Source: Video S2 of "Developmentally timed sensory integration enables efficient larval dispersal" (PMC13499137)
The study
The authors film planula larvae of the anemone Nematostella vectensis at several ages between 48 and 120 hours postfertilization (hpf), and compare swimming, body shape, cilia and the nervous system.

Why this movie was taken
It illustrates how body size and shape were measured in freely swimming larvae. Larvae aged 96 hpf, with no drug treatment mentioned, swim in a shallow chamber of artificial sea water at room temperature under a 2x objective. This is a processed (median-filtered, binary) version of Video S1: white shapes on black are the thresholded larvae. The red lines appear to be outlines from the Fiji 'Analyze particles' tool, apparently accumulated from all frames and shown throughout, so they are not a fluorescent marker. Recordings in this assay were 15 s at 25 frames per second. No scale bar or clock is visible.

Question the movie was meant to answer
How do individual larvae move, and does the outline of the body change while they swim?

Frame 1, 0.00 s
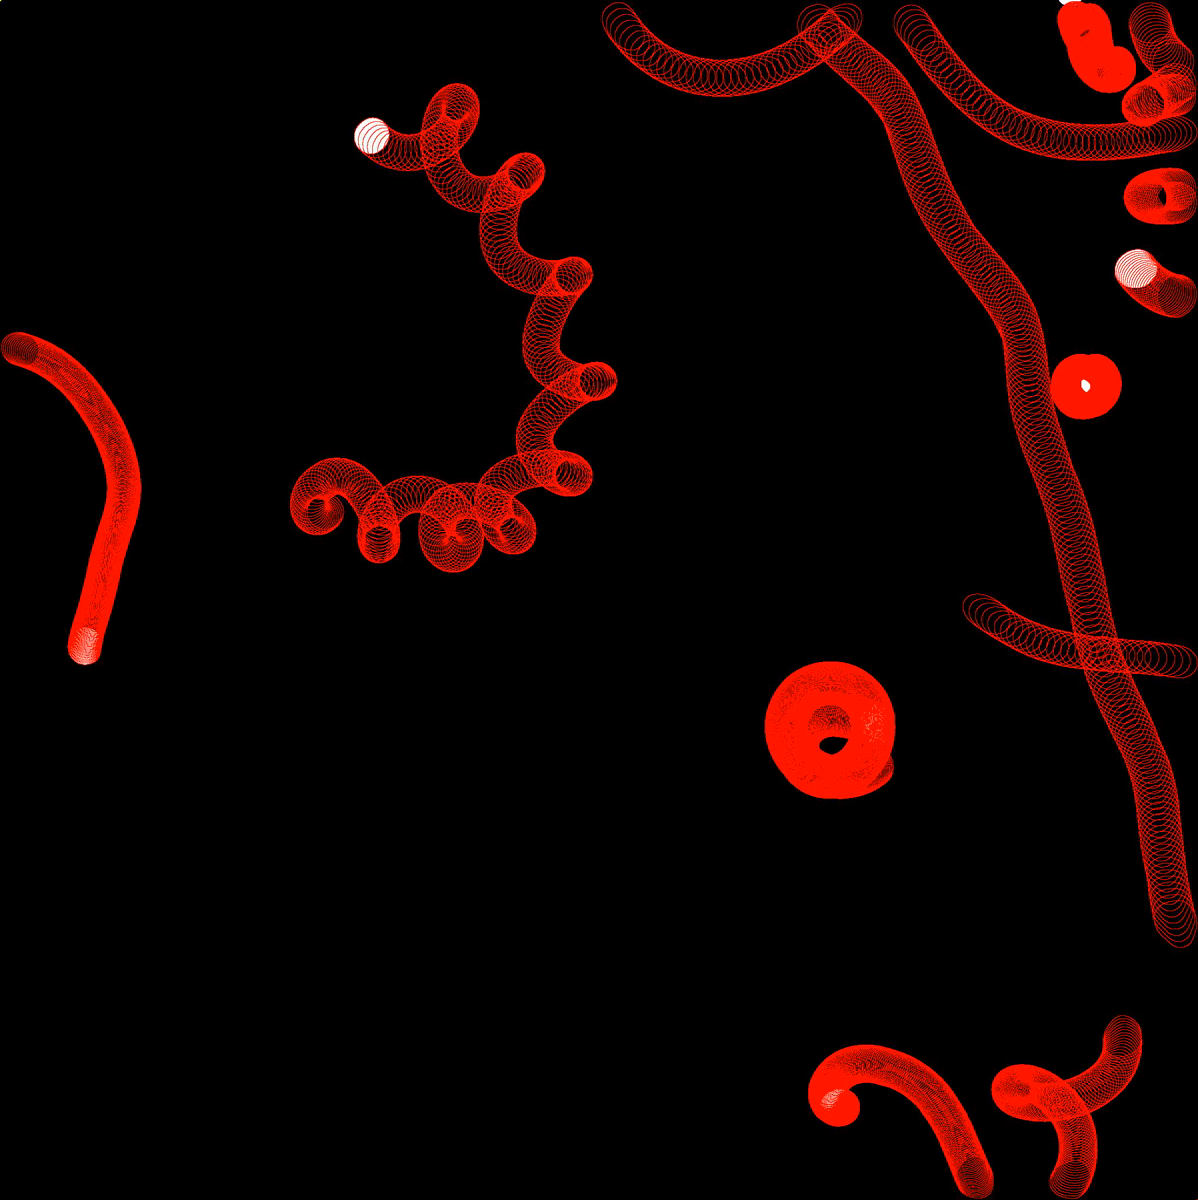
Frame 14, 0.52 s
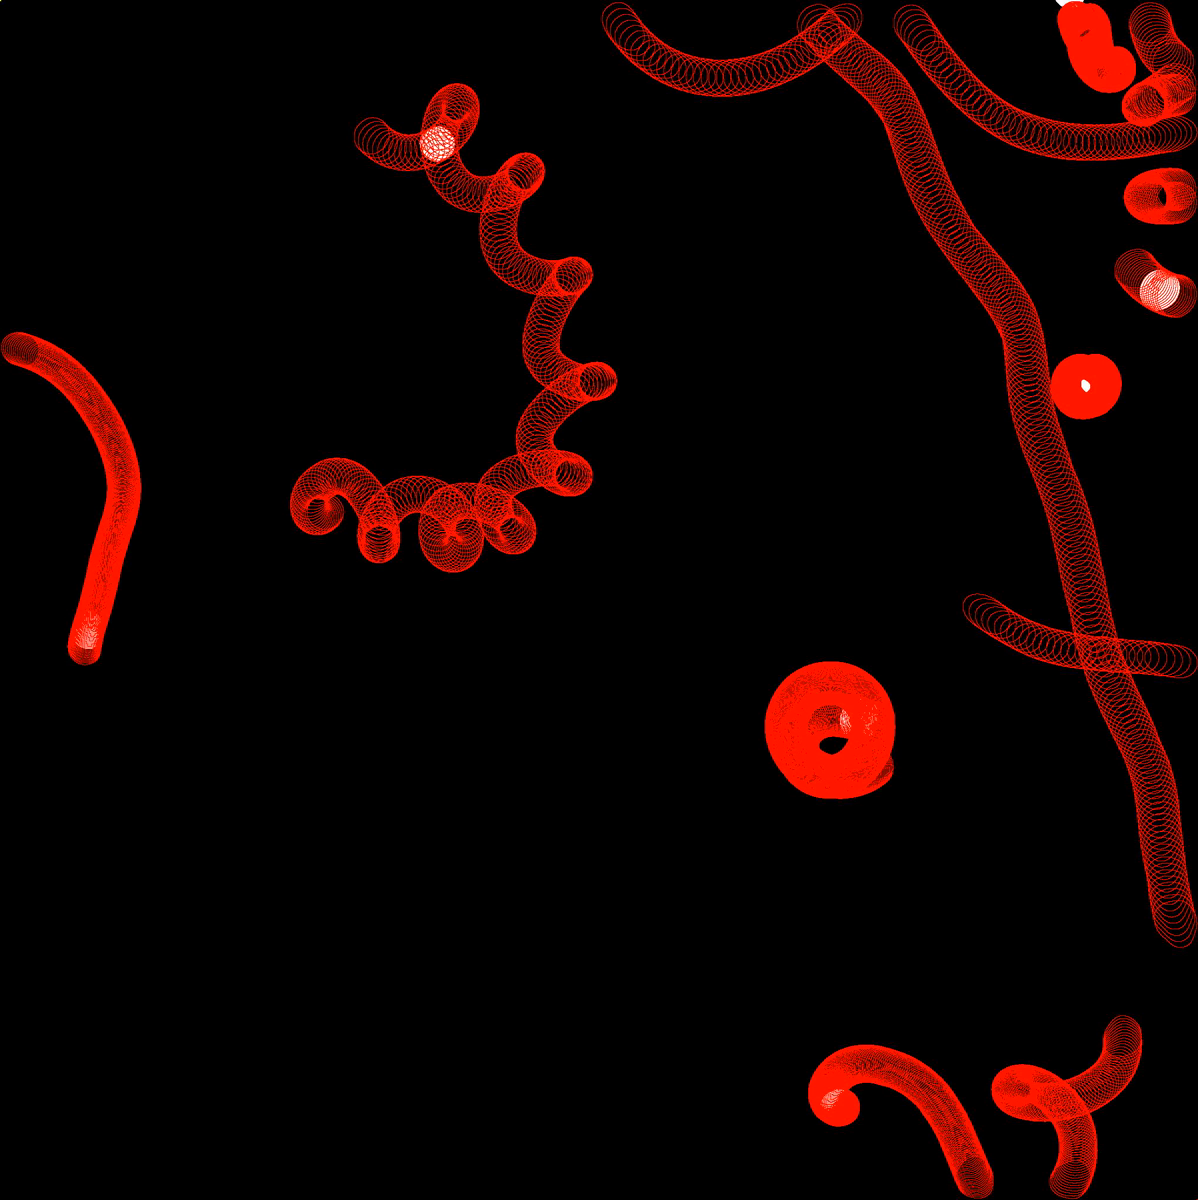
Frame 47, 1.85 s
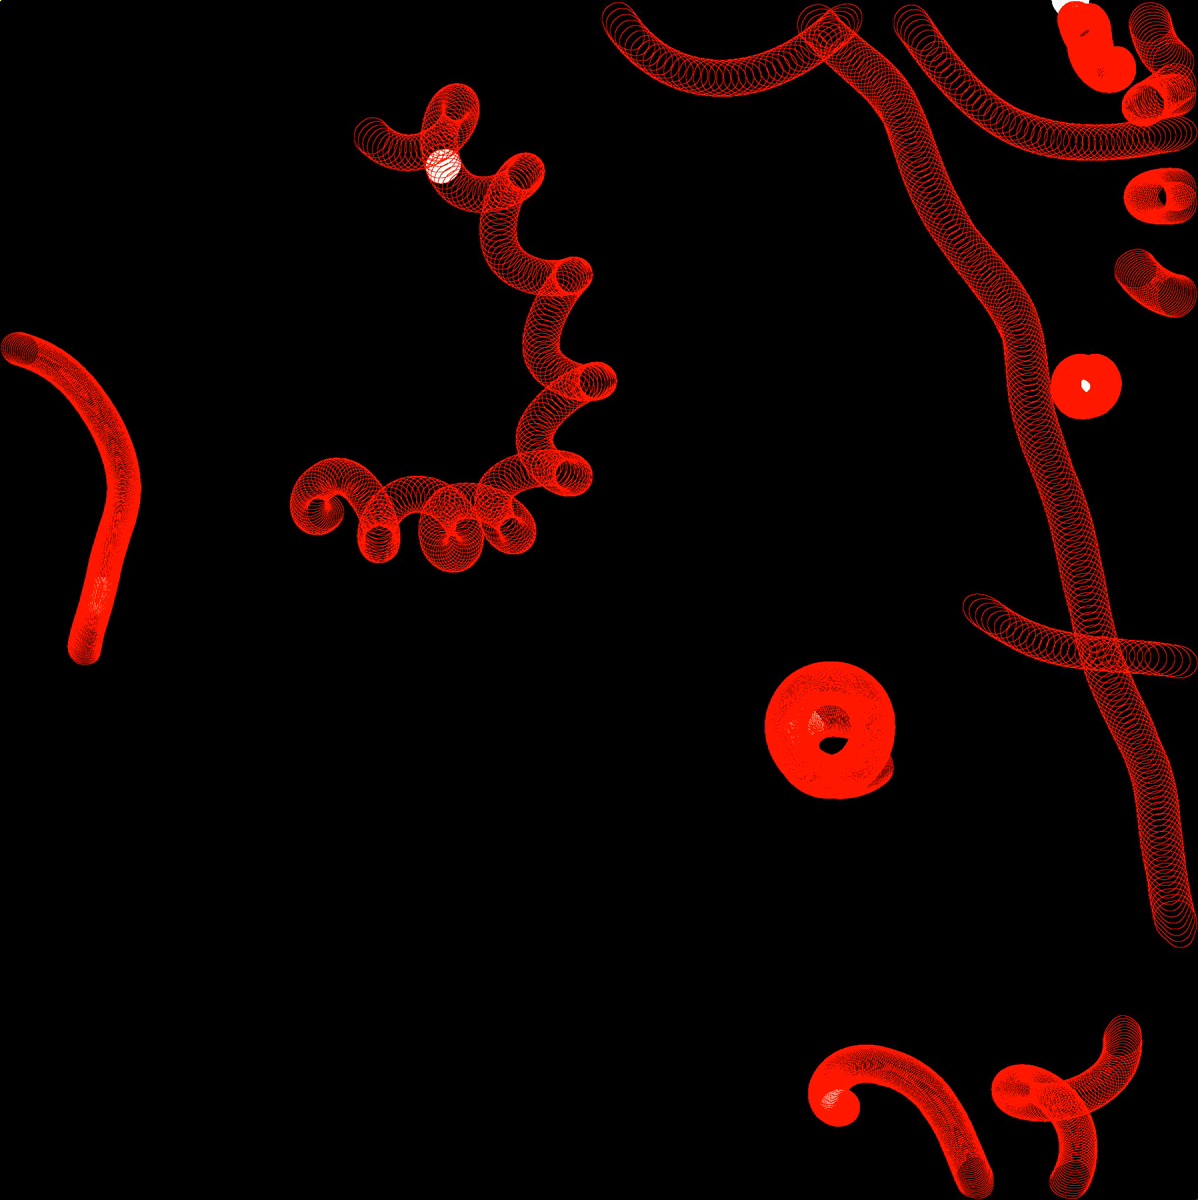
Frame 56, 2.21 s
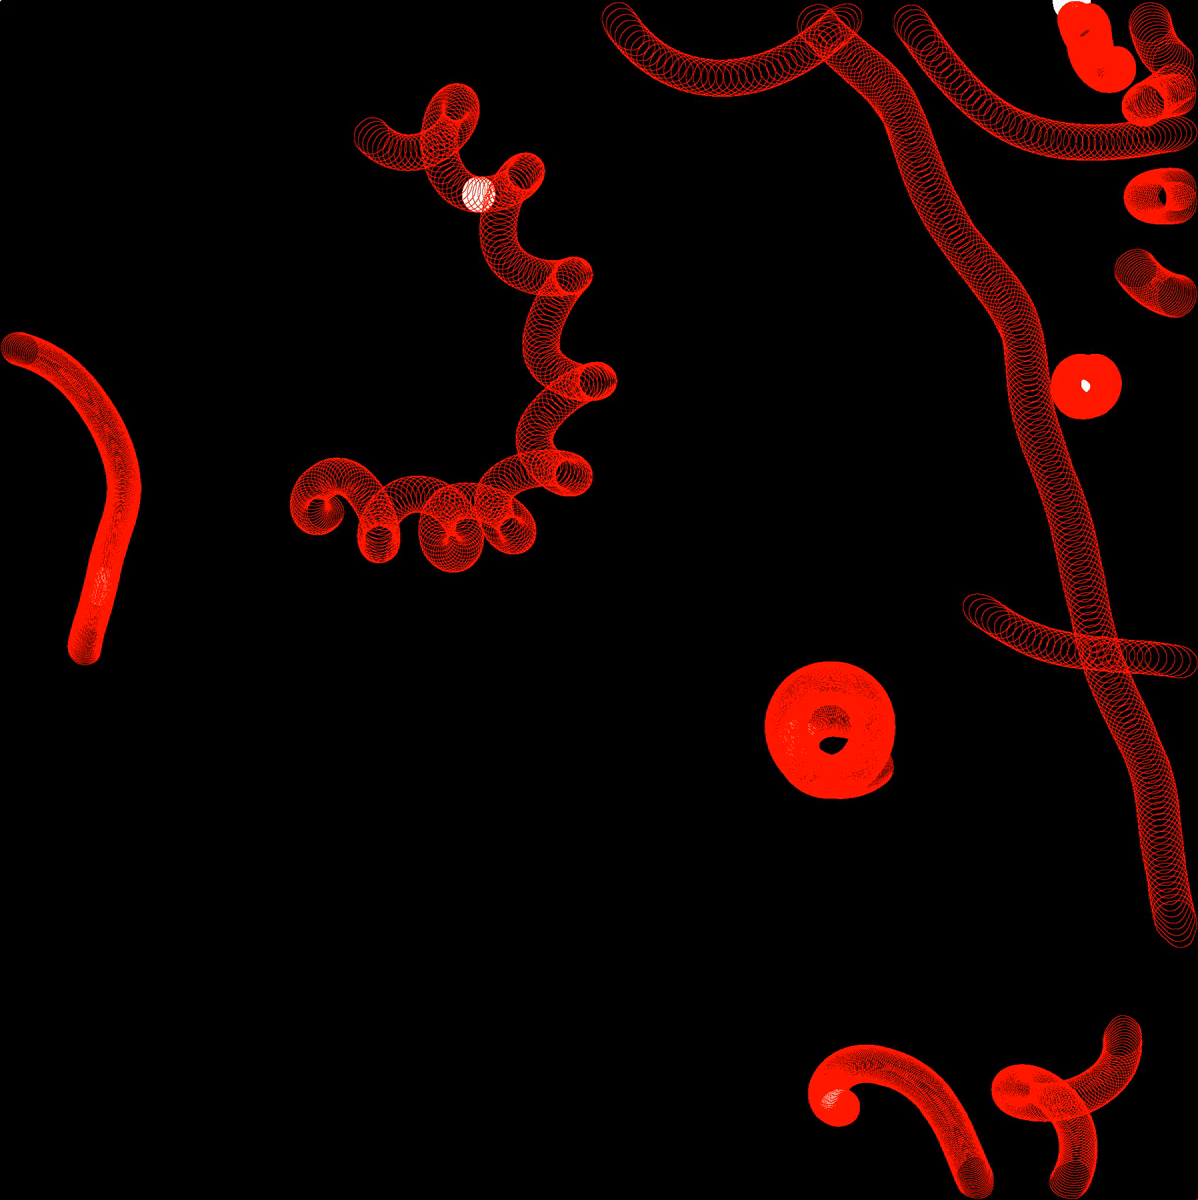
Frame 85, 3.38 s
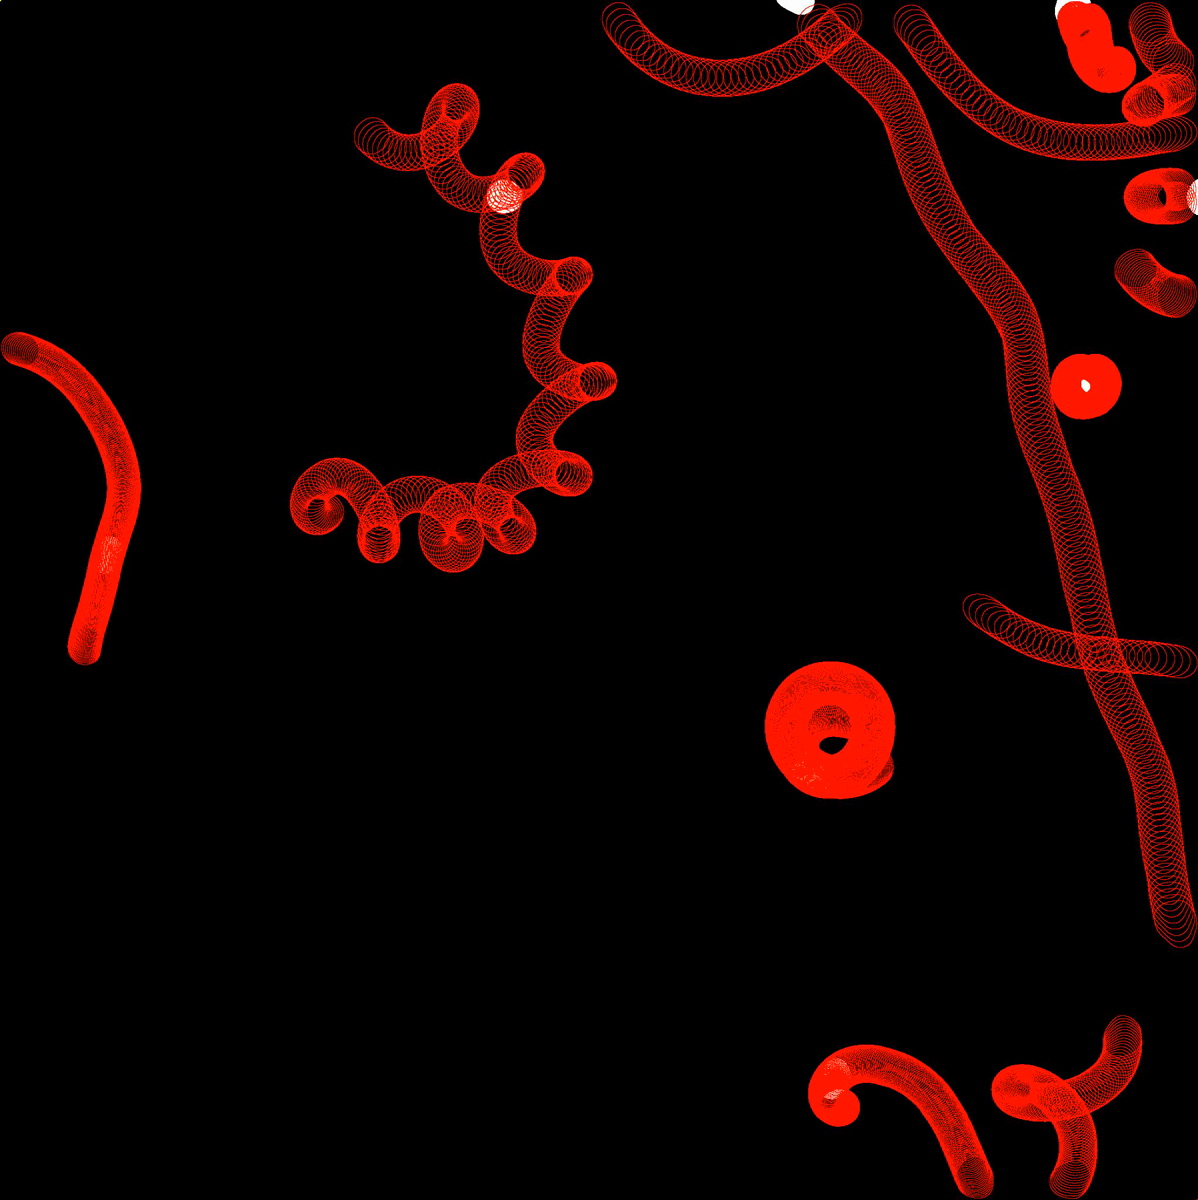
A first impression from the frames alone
Three or four separate 'visitors' at the right border may be one larva on a large cusped loop with a period near 4.7 s. The notes treat these as different animals. Seen: one larva leaves rightward at about 1.3 s. A similar-sized one enters a little higher at about 3.4 s, nearly stops, reverses and leaves at about 6.0 s. Another enters higher still at about 8.1 s, lingers around 9-10 s, turns back and leaves at about 10.8 s. The two complete visits each last about 2.6-2.7 s, each absence lasts about 2 s, and the turning points step steadily along the border. A larva near the upper corner at about 14.1-14.6 s roughly fits the next expected turn. Inference: a single looping swimmer, mostly outside the field, with a period nearly three times that of the central looper. Identity is not proven. The sense of turning seems to differ between the two complete visits, and two larvae are present in the corner at the end.

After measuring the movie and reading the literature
Two border visitors are probably one looping larva
Two of the four sea anemone larvae that seem to visit the right edge of this film one after another have nearly identical outlines and are most likely one animal swimming in loops that lie mostly outside the picture; a late third visit may be the same animal, and the first is doubtful.

Larvae of this anemone often swim in loops. If a loop straddles the edge of the picture, one animal appears as a string of short visits. The first reader proposed this for four visits at the right border. The deciding test, filming beyond the border, cannot be run on this recording, so what follows is evidence on identity and no proof.

The timing is real. The raw film shows three exits at frames 33, 151 and 270 and two entries at 87 and 205, 118-119 frames or 4.7 s apart. In the two complete visits the larva comes in leftward, nearly halts at frames 121 and 239, and leaves. The suspected opposite turning is not there: heading turns counterclockwise in 4 of 4 visits. The first visit has no halt, and the last enters from the top.

Regular timing in so few visits, noticed after the fact, is weak. I therefore compared body outlines, allowing any rotation. The two complete visits differ by 0.145 px. The same larva across a similar gap differs by a median of 0.198 (165 window pairs, 7 larvae), while different larvae never came below 0.341 (36 pairs of individuals). With size removed the two visits still match better than all 36 pairs, narrowly (0.118 against 0.166). Outline and area also change at nearly the same phase. Against this, the paths repeat only to 7 px after a 20 degree rotation, outline rotation is slower in the second visit, and its area falls further before exit. One animal remains much the best reading for 2 of 4 visits.

The last visit matches in outline with size (0.268-0.283), but not distinctively without it: 6 of 36 different pairs are as close. It is also faster and off the extrapolated path. I count it as more likely than not. The first visitor is smaller, did not slow, and is no closer in outline to the complete visits than to an unrelated larva, though it left exactly one interval earlier. It is more likely another animal.

The biology is ordinary. The paper names swirling and plots looping tracks in Figure S4e, and spiral swimming in this species is in print. I could not view main Figure 3. What is added is a probable identity for two visits and one interval, 2.8 times the central looper's. Both complete visits stay fully visible for 1.8 s, above the paper's 1.6 s rule, so one animal could be counted twice; nothing here shows that it was. Why the larva loops, and whether its period is steady, is untested.

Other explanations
(1) Visits 2 and 3 are separate larvae of like size: about 0.1. For: several larvae loop and look round end-on; size-free, a non-visitor comes as close as 0.158 to visit 3 and 0.181 to visit 2. Against: 0.145 with size and 0.118 without are both below all 36 different-individual pairs, and timing agrees. (2) Visit 4 is a new larva: about 0.35. For: top edge, faster, about 40 px from the extrapolated path, size-free outline not distinctive. Against: with size, 0.268-0.283 is below all 36 different pairs. (3) Visit 1 is another larva: about 0.6. For: smaller (1329 px against about 1390), minor axis 38.85 +/- 0.11 against medians of 41.7, no slow point, outline distance 0.447-0.65 against the others, with larva 4 at 0.517; size-free 0.40-0.52 while non-visitor 5 is at 0.192. Against: exits exactly one interval earlier, turns the same way; the same larva can differ as much (5.5% of same-larva pairs at 54-95 frames reach 0.554; 18% at 150-400 frames, from 3 larvae only, the high values from larva 4 alone). (4) Thresholding or splice artefact: below 0.01; visits are plain in raw frames. (5) A steady individual period rather than irregular looping: cannot tell; the central larva's own intervals vary 38-44 frames.

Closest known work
Nearest, opened: PMC13499137 (source), same recording type; reports swirling and plots looping tracks; in what was read it does not link border visits into one animal. PMC11019245 (opened, keyword passages): Nematostella larvae show spiral motion and often switch direction; vertical cuvette, no loop period or identity question in passages read. PMC7054338 (opened, keyword passages): Acropora palmata larvae rotate on their own axis either way with little displacement; other species, pollutant context. PMC12178989 (opened, keyword passages): an animal that leaves and re-enters view gives several tracks for one identity; the same tracking problem in other animals. PMC8187229 (abstract only): simulated multi-ciliated helical swimmers. Left as new: the probable identity of 2 of 4 visits in this one recording and an interval of 118 frames between them.

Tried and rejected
Core darkness and edge sharpness as identity marks: too close between larvae to decide. Minor axis as a tilt-free width: varied 39-42 px within one visit. Turning sense: 4 of 4 visits counterclockwise, but so are most other larvae (5 and 15 turn the other way), so weak evidence of identity. Outline rotation as a clock: it follows heading loosely and under-reads it in the known looper (-1855 against -2590 deg), and differs between visits 2 and 3. Carrying the visit 2-to-3 shift one period forward and back predicts visits 4 and 1 only to about 25-50 px and not their speeds. My first version's statement that the outline match survives removing size holds for visits 2 and 3 only; it fails for visit 4.

